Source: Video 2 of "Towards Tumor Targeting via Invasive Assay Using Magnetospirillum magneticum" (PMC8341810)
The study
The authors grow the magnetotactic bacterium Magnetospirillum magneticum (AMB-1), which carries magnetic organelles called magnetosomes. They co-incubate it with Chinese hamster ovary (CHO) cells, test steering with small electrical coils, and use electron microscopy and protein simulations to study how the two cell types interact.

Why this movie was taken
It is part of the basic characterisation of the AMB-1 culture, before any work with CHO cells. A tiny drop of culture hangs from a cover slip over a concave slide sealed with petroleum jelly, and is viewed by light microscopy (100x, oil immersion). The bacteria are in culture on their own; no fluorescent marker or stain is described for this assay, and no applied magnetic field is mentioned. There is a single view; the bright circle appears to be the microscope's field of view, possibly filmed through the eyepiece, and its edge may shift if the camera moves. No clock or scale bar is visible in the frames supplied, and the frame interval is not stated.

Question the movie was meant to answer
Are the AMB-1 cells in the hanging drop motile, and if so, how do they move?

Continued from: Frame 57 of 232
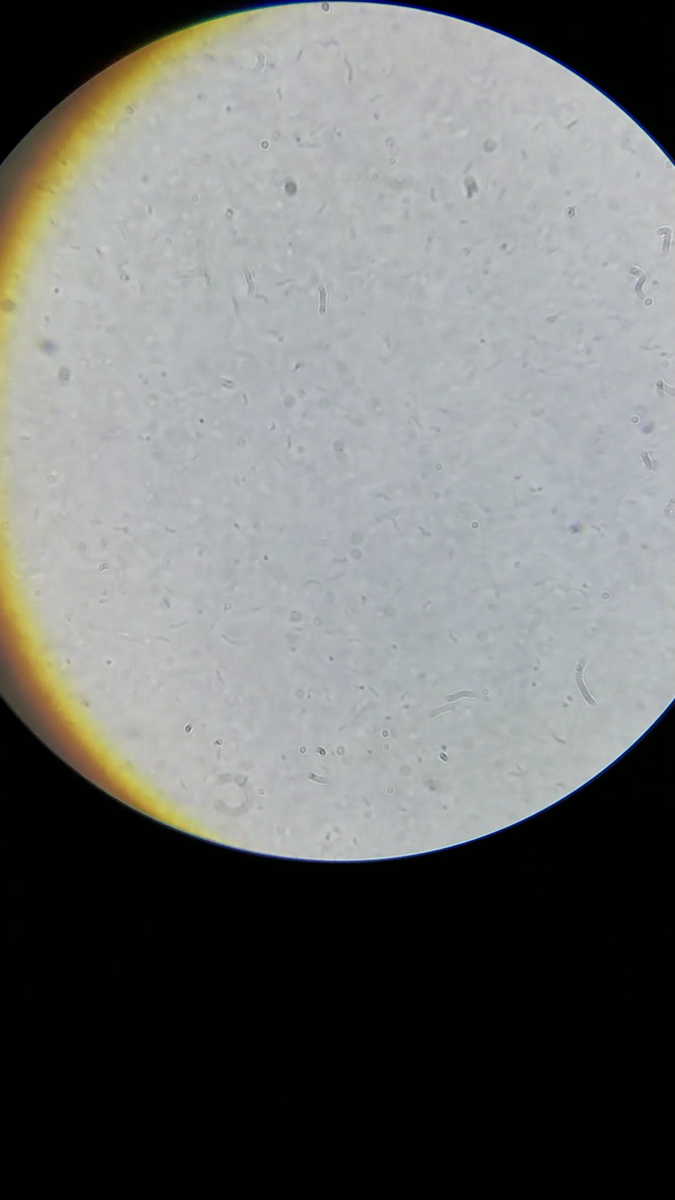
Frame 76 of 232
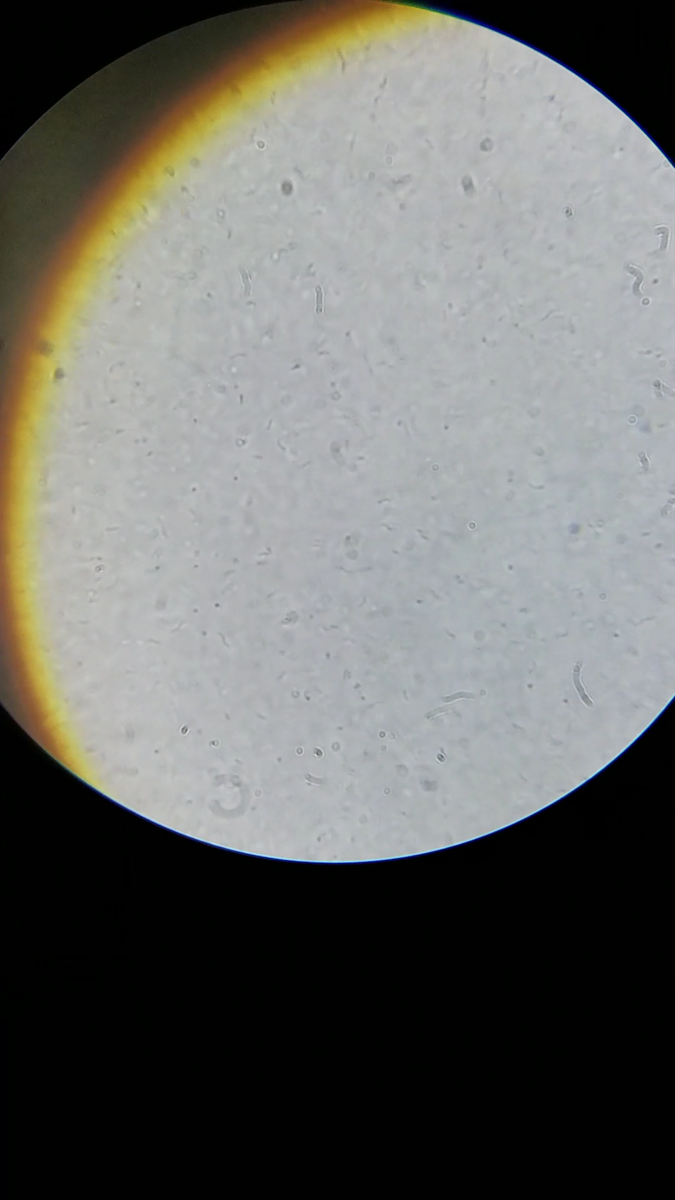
AMB-1 swimmers make some of their fastest runs so far. In the upper near side of the drop, one cell covers about six body lengths in ten frames, more than half a length per frame, and another beyond the paired filaments runs the opposite way at a similar speed. A slower, distinct rod left of mid-drop swims straight with its body pointing along its path. Such different speeds and headings fit cells driven by their own flagella.

Some cells that looked parked prove to be only temporary residents. Below the paired filaments, a refractile short cell or closely paired cells hold position for about three frames, then are gone by the next sampled view. A small cluster appears between the two filaments, separates into distinct dots over the next few frames and is blurring by the end. Cells tilting, diffusing or swimming through focus could each produce this.

In the lower drop, a wavy cell at a resident's place now lies more steeply, while its faint neighbour is hard to find. If these are the pair I called attached, firm attachment along the body was too strong a reading; loose contact fits better. The filaments keep their spacing, so flow is not sweeping cells away.

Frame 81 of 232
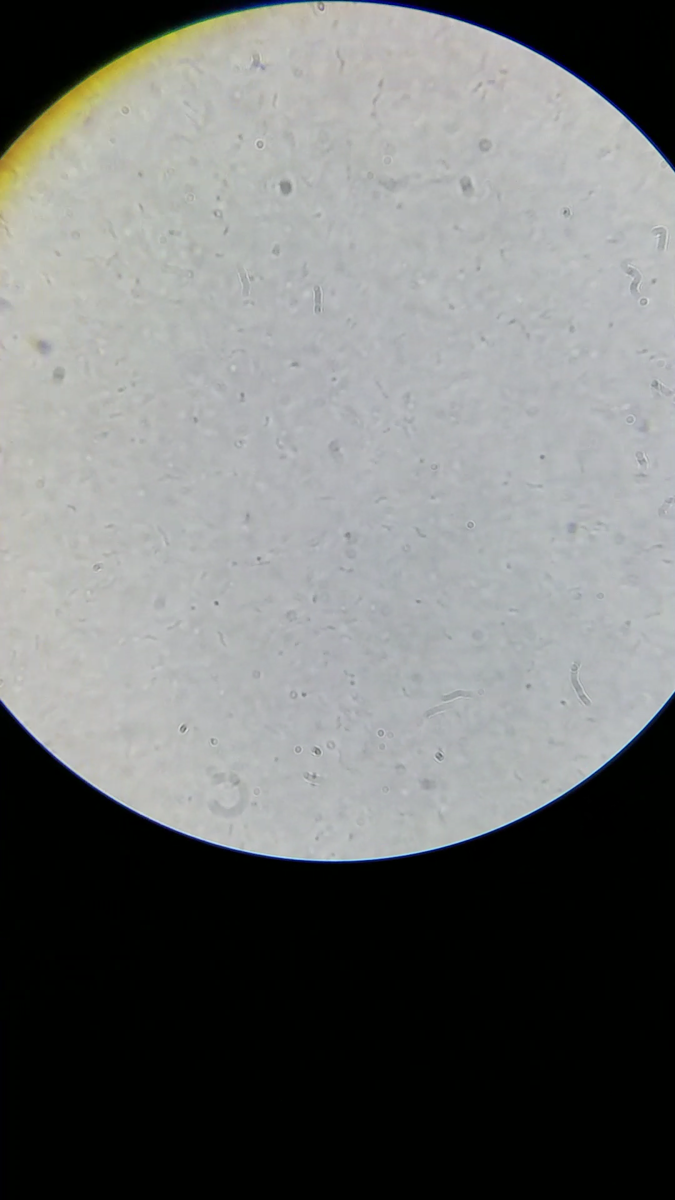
Swimming and bobbing AMB-1 cells are both plain here. Left of mid-drop, a distinct rod goes on swimming straight along its own axis, covering about two body lengths in five frames. Higher up on the same side, beside two compact stationary cells, another cell advances obliquely and then slows almost to a stop, as if its motors had paused or it had met the glass.

Other cells move mainly up and down through the focal layer. Above and between the paired filaments, a compact cell stays in nearly the same place while its contrast changes between dark, refractile and blurred grey. A small body crossing focus gives this kind of contrast reversal, so it is probably bobbing or tilting in depth. Brownian motion or loose tethering explains that more simply than a swimming run, though flagellar torque could contribute.

Just below the same filaments, two short rods keep their places and angles, and the wavy cell in the lower drop keeps its steeper pose, so these residents may be near or loosely touching the cover slip. The filaments keep their spacing, again arguing against flow. Cells on the side where the shadow withdraws are newly lit, not arriving.

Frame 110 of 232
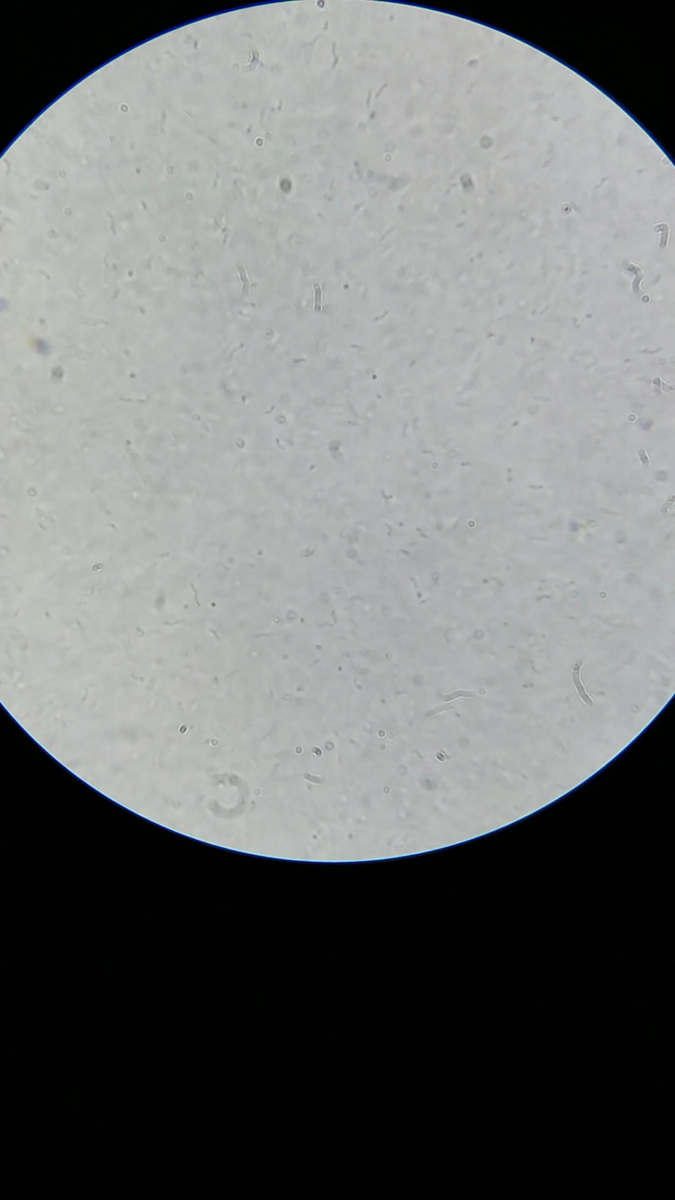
AMB-1 cells swim long runs here, and one also backs up. In the lower drop, a cell already under way keeps a nearly level, straight course for more than six body lengths. Left of mid-drop, the cell that had slowed almost to a stop beside two compact stationary cells moves off again back along the line it came by, about one and a half body lengths, without swinging its body round. That is a reversal, as expected if the two polar flagella switch roles; AMB-1 has one flagellum at each pole and Magnetospirillum is known to run and reverse without turning its body [PMC11293504].

A few small residents persist much longer. Just below the paired filaments, a short rod lies almost flat at nearly the same place throughout. Free rotational diffusion should turn a cell this small, so it is probably held against the cover slip. Above the left filament, a small cluster stays put but changes outline from view to view, as if its cells wobble while loosely tethered, or neighbours come and go around them.

The filaments hold their spacing, so flow explains neither the runs nor the turnover. Cell axes remain mixed.

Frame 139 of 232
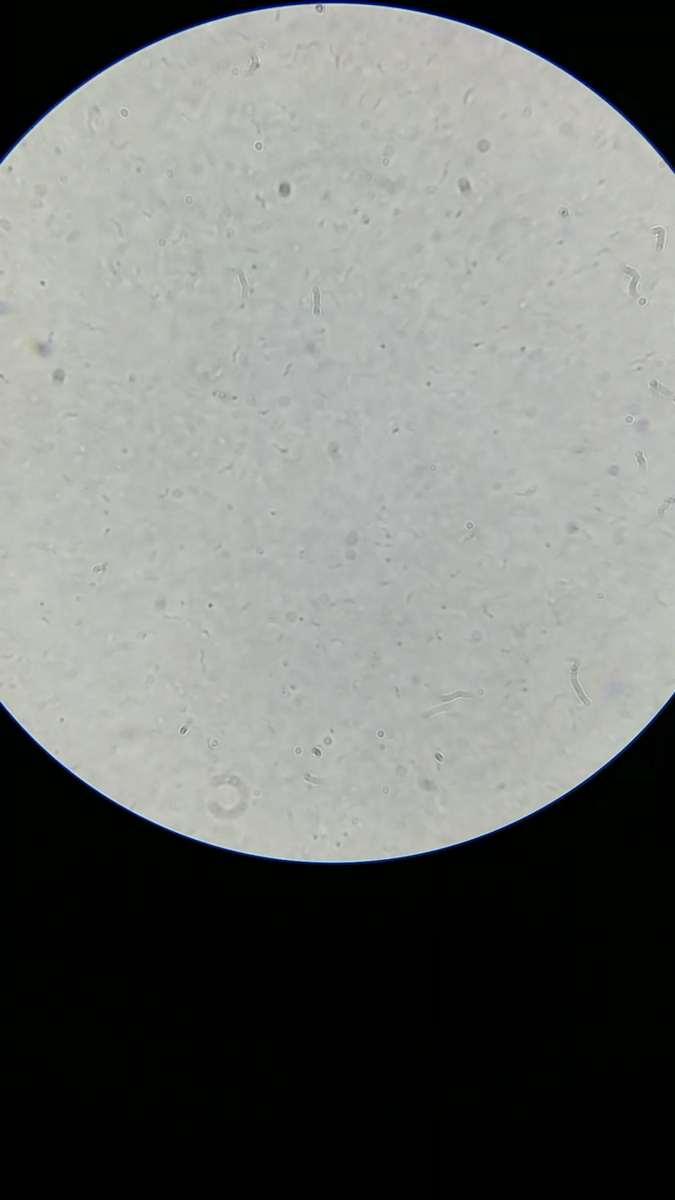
AMB-1 cells make sustained runs in this interval, and at least one reverses. One slender cell in the lower drop swims about seven body lengths on a gently sloping path, its body always aligned with its travel. Another swims the opposite way to the first long runner of the previous interval, passes a pair of stacked round bodies, and beyond them a wavy cell, probably the same one, stops and begins to slide back along the same line. At the near side of mid-drop a compact cell also advances, pauses and starts to retreat. Backing up without turning round fits flagella at both poles.

The residents are loosely held. The flat rod below the paired filaments keeps its angle for part of the interval, then tilts in steps to a steep pose while shifting less than a body length, so it probably pivots on a point of contact rather than lying glued along its body. The cluster above the left filament has dispersed, and a compact cell again sits at that filament's lower end. To the right of the filaments, two compact cells mark nearly the same places in most views, which suits a loose tether.

The fixed filaments again exclude flow.

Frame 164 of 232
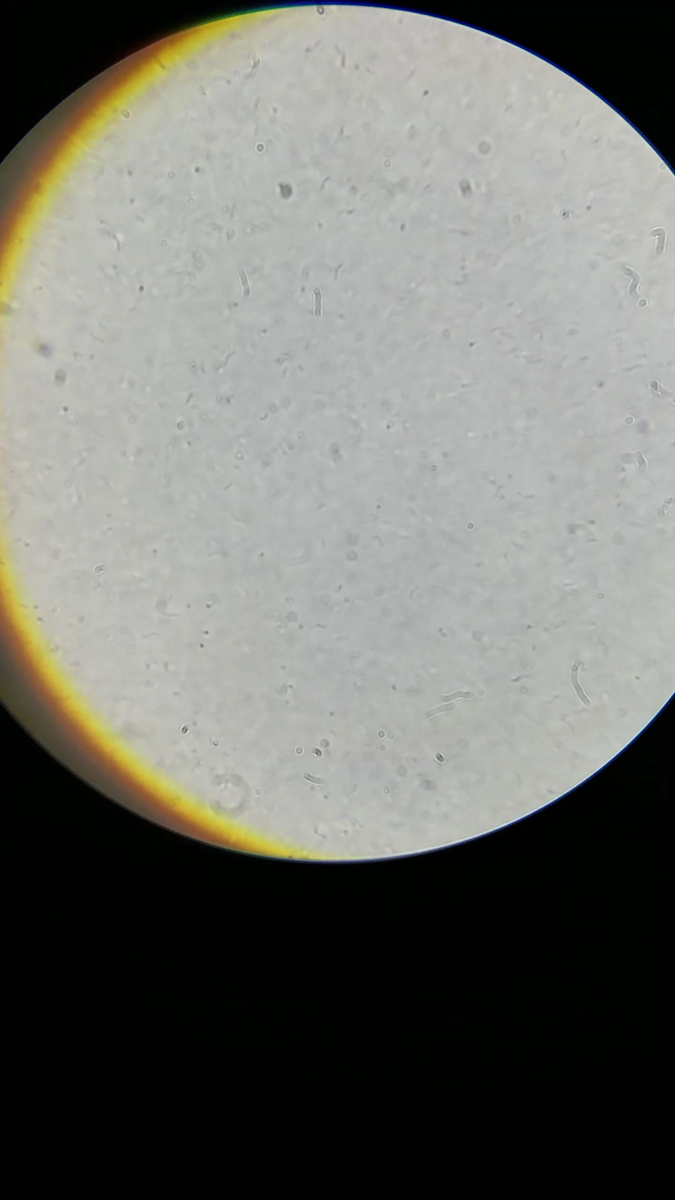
AMB-1 swimmers pass each other on the far side of the drop while other cells linger lower down. One cell crosses there in a straight line at about 0.6 of a body length per frame, covering over four lengths in eight frames. Over nearly the same frames, another just above it swims the other way at a slightly lower speed. Two neighbours travelling in opposite directions past fixed bodies cannot be drifting in a current, so both are propelling themselves.

In the lower drop, one compact dark cell holds its place relative to the fixed bodies for the whole interval. A second is present a few body lengths away by about two-thirds of the way through and stays, and a third is beside it by the end. Tilting end-on, slow diffusion into focus or weak adhesion could each produce this.

A round body near the lower rim changes from a pale ring to a dark, compact form about midway, then stays that way, while its neighbours keep their contrast. A general focus change is therefore unlikely; it may have shifted in depth, or a small cell may have lodged over it.

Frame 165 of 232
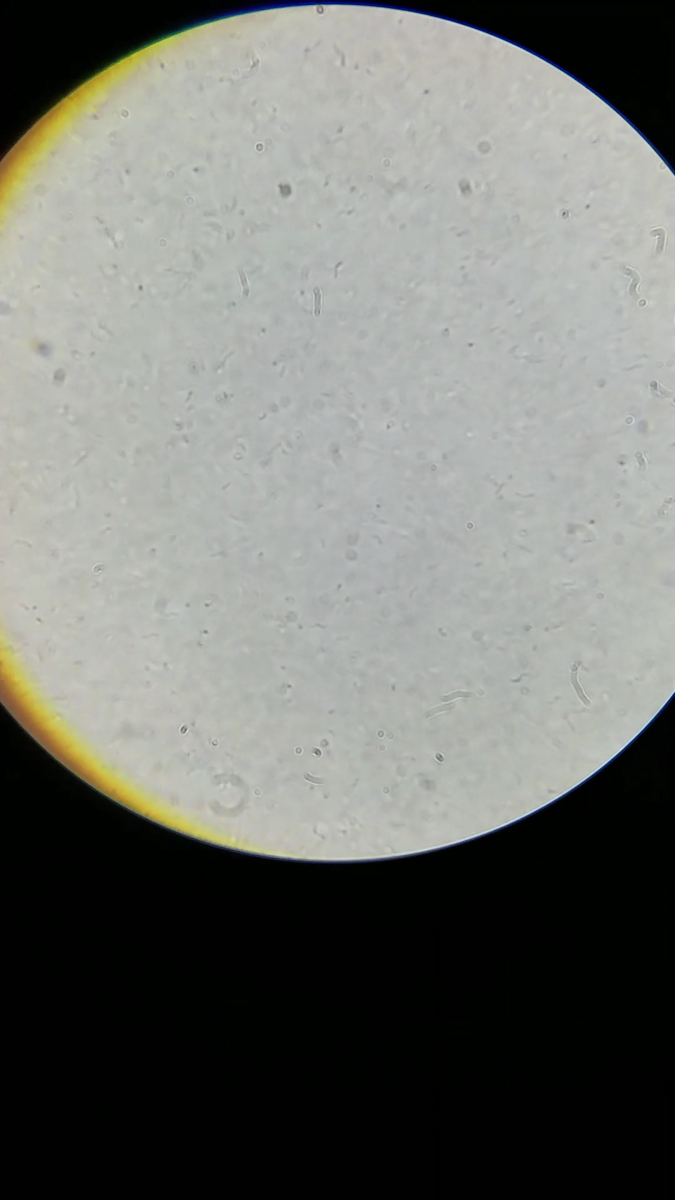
Over this single frame step, most AMB-1 cells barely move, and the swimmers advance by less than half a body length. A rod above the left paired filament, already on a straight course toward the upper rim, takes one such step. One frame alone would not show that this is propulsion; it counts only because the step continues the cell's earlier heading.

In the lower drop, one cell changes quickly in depth or tilt. Of two compact dark cells close together there, one stays sharp and in place while its neighbour fades at nearly the same spot. The surrounding cells and round bodies keep their contrast, so a general focus change is unlikely. The fading cell probably began to slip out of the focal layer or tip over. If it is the late arrival of the previous note, describing it as settling was too strong, and a brief visit fits better.

A few other small cells change contrast nearly in place, including a short rod above the paired filaments that becomes darker. Brownian motion near the glass could explain these changes, although flagellar torque is not excluded.

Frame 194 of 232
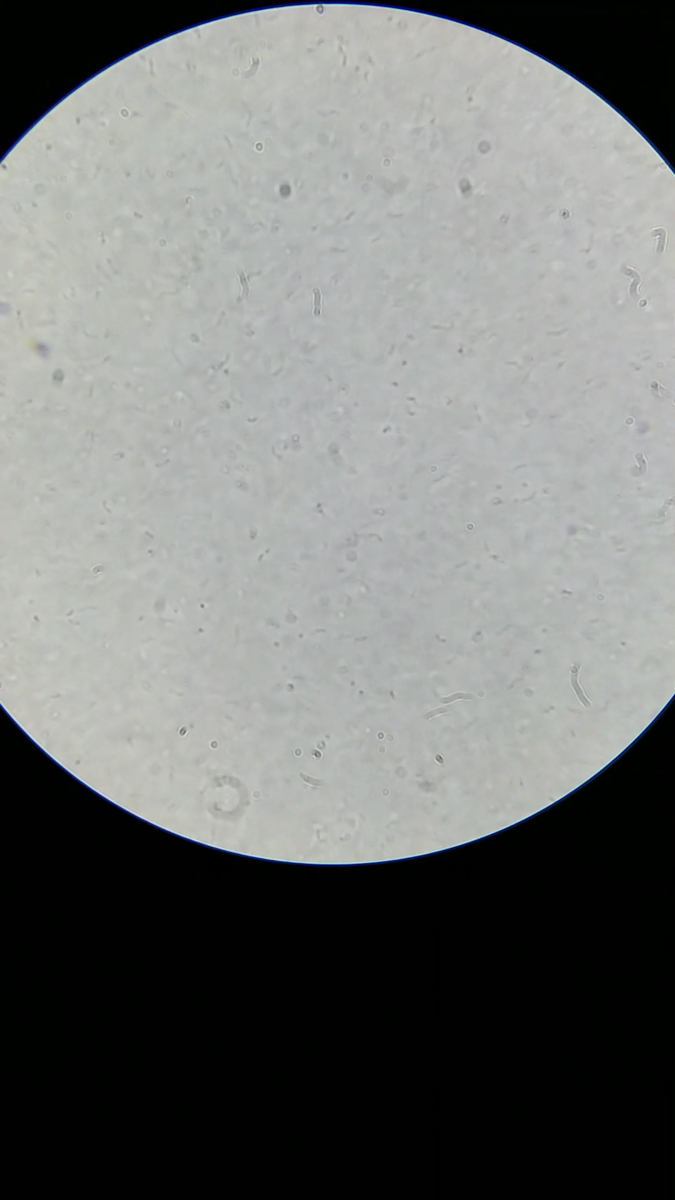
AMB-1 cells swim straight through this interval among a few that stay put. Near the upper rim on the far side, a rod swims obliquely downward for about six body lengths in eleven frames, its body pointing along its path. The rod above the left paired filament goes on swimming the other way, toward the upper rim, for several lengths more. Travel along the body axis is what polar flagella should produce; diffusion would move a rod in any direction.

In the lower drop, a short cell just above the staggered pair of filaments keeps its place beside a blurred round body in every sampled view. Free diffusion should have carried a cell this small away, so weak adhesion to the cover slip is likely. Where a neighbour had faded to a smudge, two compact dark cells now lie close together again. If they are the same two, the faded one only bobbed or tilted in depth, though replacement is possible.

A short fixed rod near the far side looks longer and hooked by the end because a diffuse spot, which wanders across the fixed bodies and is probably dust in the optics, overlaps it. The filaments still exclude bulk flow.

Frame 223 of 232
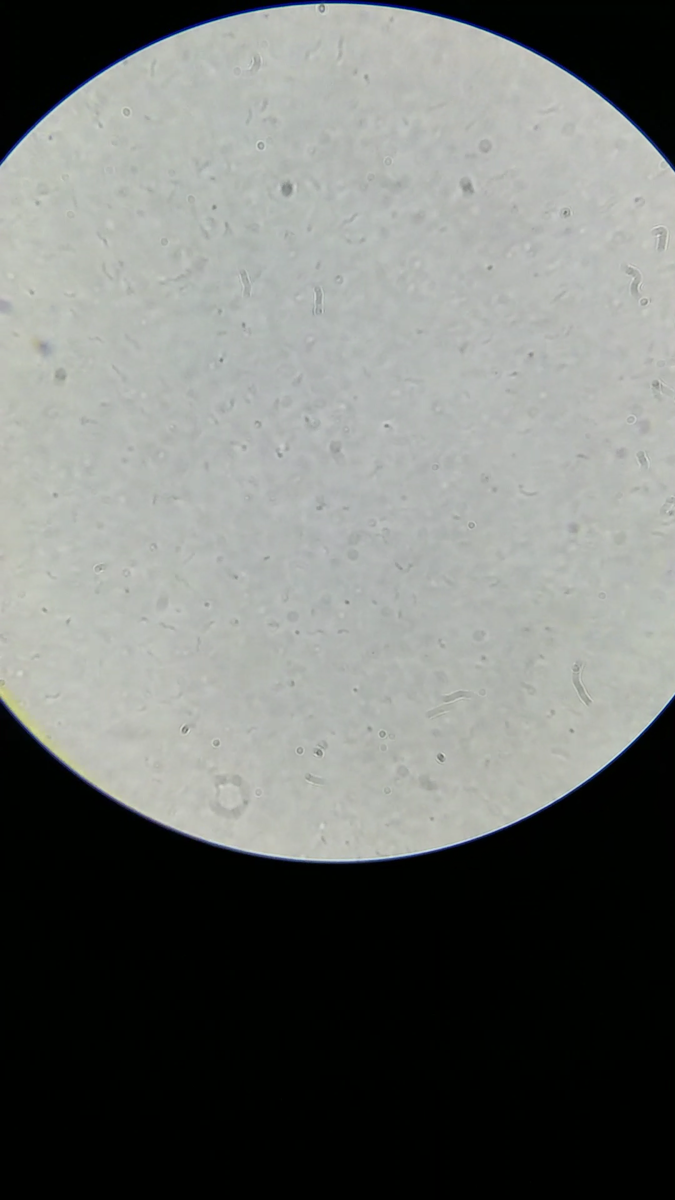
One AMB-1 cell now shows its helical shape as it swims. Above the two large round bodies in the upper drop, a wavy cell glides about seven body lengths across the field on an almost level path, at roughly 0.4 of a body length per frame. Its dark segments brighten and fade along the body as it goes, as a turning helix would look in this light, though I cannot resolve the rotation or the flagella. It keeps one heading throughout, while compact cells just below it stay near their places.

In the lower drop, neighbouring cells differ in how long they linger. Of the two compact dark cells close together, one stays within about a body length while its contrast varies. The other keeps its place at first, then is no longer recognisable there by about midway. Losing one without the other argues against the two being a stably joined pair.

The short fixed rod near the far side looks plain again once the diffuse spot has moved off it, so no second cell was lodged there. The filaments and round bodies keep their spacing, so flow is still unlikely, and cell axes remain mixed.

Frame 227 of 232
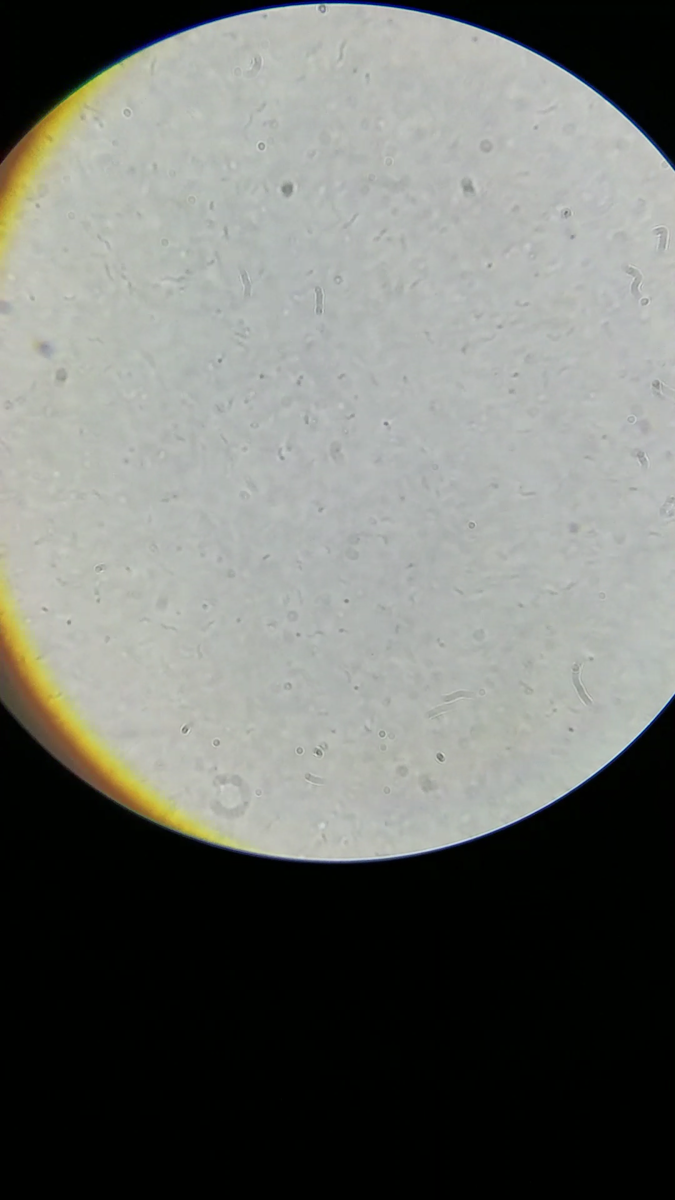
Over these four frame steps, swimmers move a body length or more while most small AMB-1 cells in the lower drop hardly travel. In the upper near side of the drop, a slender rod slides about one and a half body lengths along its own axis without changing its angle, which is swimming rather than drift. 

In the lower drop the changes are mainly in depth or tilt. Short dark cells near the advancing shadow keep their spacing, while wavy and thin curved cells nearby hold place and angle. At least one compact dark cell turns into a paler, ring-like body almost in place by the second or third step. It probably bobbed through focus or tipped; neighbours that stay dark argue against focus change alone, although slight focus drift may contribute.

These residents behave like micrometre-sized bodies in hindered Brownian motion or weak contact with the glass, and weak flagellar torque is not excluded. Swimmers and residents thus still share the drop. The filaments keep their spacing, against flow.

